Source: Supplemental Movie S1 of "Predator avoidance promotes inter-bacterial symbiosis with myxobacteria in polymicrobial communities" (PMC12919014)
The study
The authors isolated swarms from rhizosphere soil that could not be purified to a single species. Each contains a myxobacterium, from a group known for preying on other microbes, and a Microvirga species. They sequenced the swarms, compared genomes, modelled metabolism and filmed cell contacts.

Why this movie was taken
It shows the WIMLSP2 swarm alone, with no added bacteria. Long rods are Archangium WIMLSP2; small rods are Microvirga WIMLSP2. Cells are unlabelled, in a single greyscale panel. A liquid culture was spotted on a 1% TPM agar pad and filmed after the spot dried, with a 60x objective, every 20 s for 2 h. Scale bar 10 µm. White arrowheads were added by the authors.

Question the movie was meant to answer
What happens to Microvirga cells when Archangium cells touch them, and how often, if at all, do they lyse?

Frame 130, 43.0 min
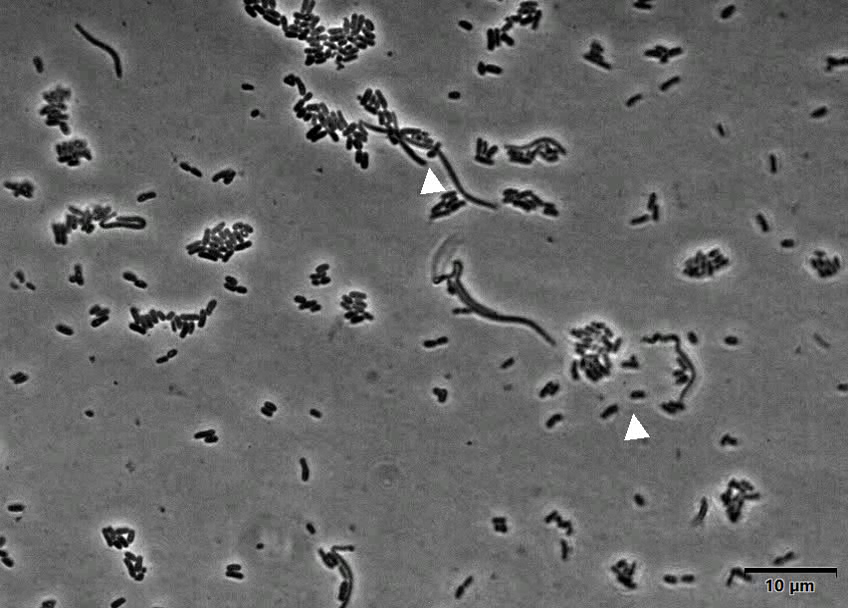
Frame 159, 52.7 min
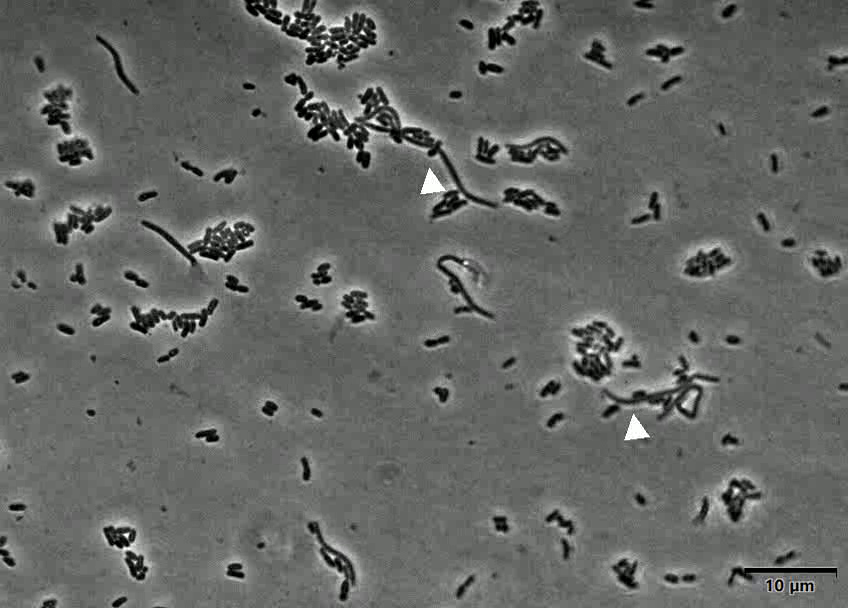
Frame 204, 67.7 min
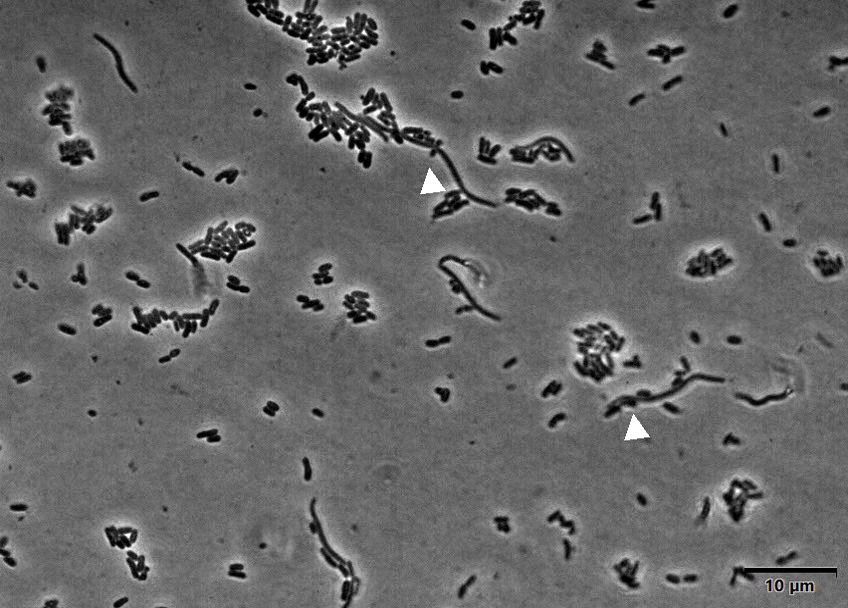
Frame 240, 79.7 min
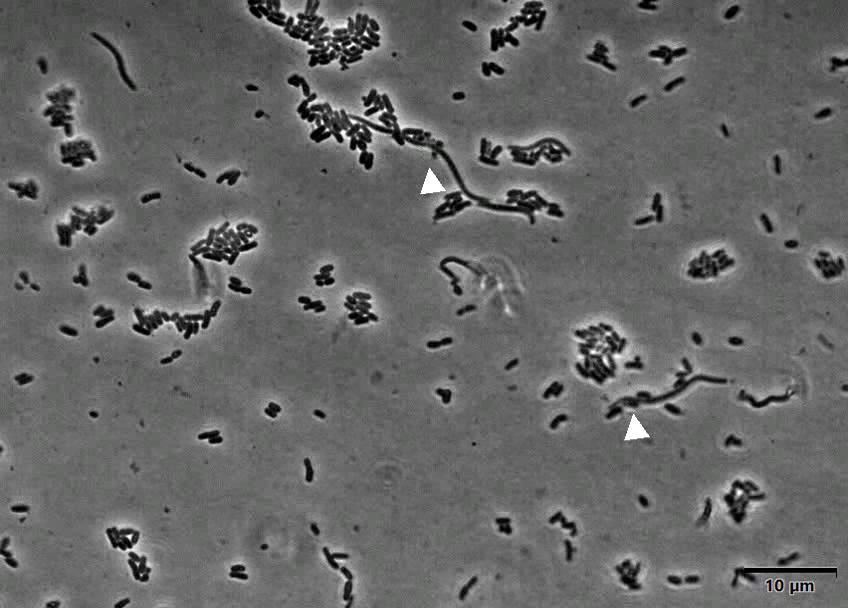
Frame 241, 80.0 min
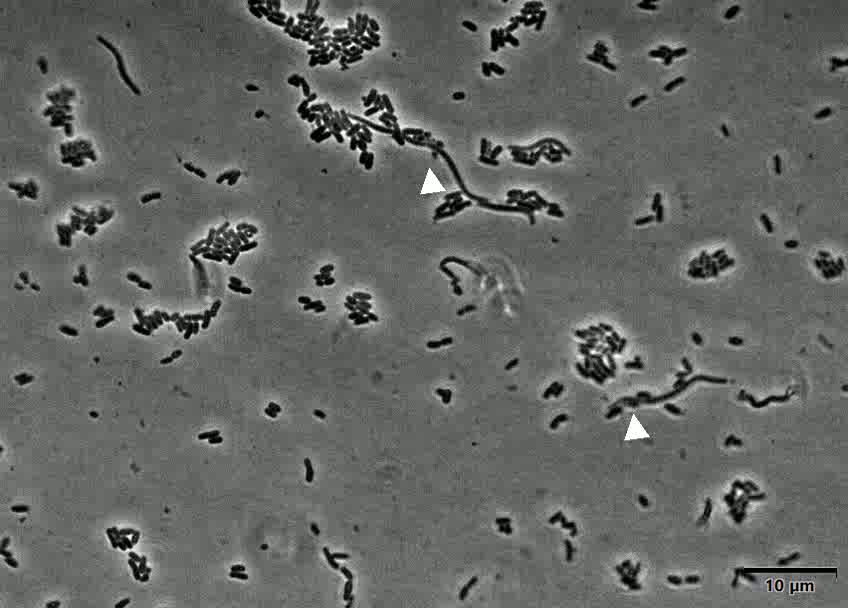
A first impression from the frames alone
Three Archangium leave the focal plane one end first, two of them as growing coils. Seen: at three separate places the dark body shortens as a pale arc or blurred tail appears at one end. The central cell shows a first arc at about 39 min and has lost its dark body by 96 min. The cell beyond the lower arrowhead coils from about 65 min, regains dark length by 88 min and then fades again. The left-hand cell has a blurred tail from about 58 min. Microvirga nearby stay sharp during most of this. Inference: the cells are gliding out of the plane, either boring into soft agar or rising off it. Known: some myxobacteria penetrate or etch agar. The reversal in one cell argues against lysis. Three-dimensional movement was not part of the movie's stated aim.

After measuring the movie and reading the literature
Predatory soil bacteria slide out of focus end-first
In one two-hour movie, three of at least seven long predatory bacteria slid fully out of the focal plane end first, and two of the three came back into view at least once, which may be burrowing into the soft gel, but the direction was never tested.

The tests that would settle direction, z-stacks, a membrane dye, and agarose or stiffness controls, cannot be run on these files. What follows is therefore firm on movement out of the plane and only a preference on where the cells go.

In Movie S1, 3 of at least 7 Archangium lose their dark phase-contrast body from one end while a blurred or pale continuation appears beyond it. A fourth blurs only at its tip late on; the others do not fade out this way. Nearby Microvirga stay sharp, drift is smooth, no frames are duplicated, and the brief global focus jumps come after all three events. This is not a focus artefact.

The right-hand cell is the clearest. From frame 190 to 251 its dark end stayed at one spot within about 0.15 µm while its visible length fell from about 8 to 2.7 µm, rose to 6 and fell again. Dark area and pale signal moved oppositely (rho -0.77; background 0.06). It then surfaced a few micrometres away, lay in focus, and faded once more. The left-hand cell put in a blurred tail, withdrew it completely, then re-entered. The central body was at least two cells: one glided away, the other became a growing coil. Return to focus argues against lysis.

Several results limit this. The anticorrelation was not found for the central or left cell. The pinned entry was measured in one cell, and resurfacing was seen in one. The out-of-focus images are nearly still, but right and left vary slightly more than bare background. The focus jumps sharpened none of the coils, so above and below cannot be told apart. Nothing similar was seen in sampled frames of S2 or S3, the two other movies with Archangium; the automatic search failed. I put entry into agar at about 60% and rising onto another surface or into a film at about 28%. Boring, digestion and pre-existing cracks are not separable, and a soft or cracked pad would fit confinement to one movie.

The authors had noticed: the S1 caption says some Archangium 'can be seen moving out of focus'. Figure 6 does not show it, and keyword reading of the published version found nothing. Colony-level agar etching by other myxobacteria and growth-driven gel invasion by E. coli are known. Left as new is the single-cell sequence: end-first exit, return, and one resurfacing. Older myxobacterial literature was poorly covered by my ten searches. Contacts made out of focus could be missed in manual predation scoring (inference, untested).

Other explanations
1. Rising off the agar into residual liquid or onto a second surface such as a coverslip: about 28%. For: spot only just dried, geometry unstated, sign of defocus unknown. Against: pinned entry (1 cell) and nearly still coils, though a cell stuck to a second surface would also be still.
2. Lysis or loss of contrast in plane: about 4%. Against: left cell withdraws (162-166), right cell re-darkens (252-276). Death of the central cell after frame 290 is not excluded.
3. Focus drift: about 1%. Against: neighbours stay sharp; global jumps come after frame 310.
4. Climbing over other cells or slime: about 5%. Against: no second cell visible at the entries; weak, because unlabelled slime is hard to see.
5. A soft, cracked or furrowed pad letting cells in passively: a version of the agar reading, not separable, and favoured by its confinement to one movie.

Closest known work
Nearest for the observation: PMC12919014 (source, opened), caption notes cells moving out of focus. Left as new: 3 of at least 7 count, end-first order, return to focus, one pinned entry, one resurfacing.
Nearest for the explanation: PMC10435759 (opened by keyword): Nannocystis strains 'agarolytic' with deep etches in agar; Polyangium and Sorangium named as agarolytic genera; Archangium lansinium (MIWBW) not in the agarolytic list. Differs: colony level, other genera, no single-cell entry.
PMC4208374 (opened by keyword): growing E. coli microcolonies invade agarose. Differs: driven by growth pressure, no active motility.
PMC6992375 (opened by keyword): 3D gliding of M. xanthus, height changes of order 90 nm on glass. Differs: no burial.
PMC10794672 (opened by keyword): Archangium lipolyticum, film-like swarm; no mention of penetration found.
PMC13293253 (published version, opened by keyword): no mention found.
PMC10495355, PMC8570273: search results only, not opened.

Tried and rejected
Came out against or empty: (a) dark-versus-pale anticorrelation holds for right only, not central or left; (b) sign of defocus from focus jumps inconclusive, none of the coils sharpened; (c) no repeat in S2 or S3 on sampled frames; (d) temporal sd of right and left slightly above background. Unusable: fixed-box dark counts, contaminated or misplaced; automatic blurred-patch search, which picked up halos and so says nothing about absence. Corrected from the first reader: the central body starts as at least two cells; the left cell is a blurred fan rather than a coil; the right cell resurfaces at a different place.

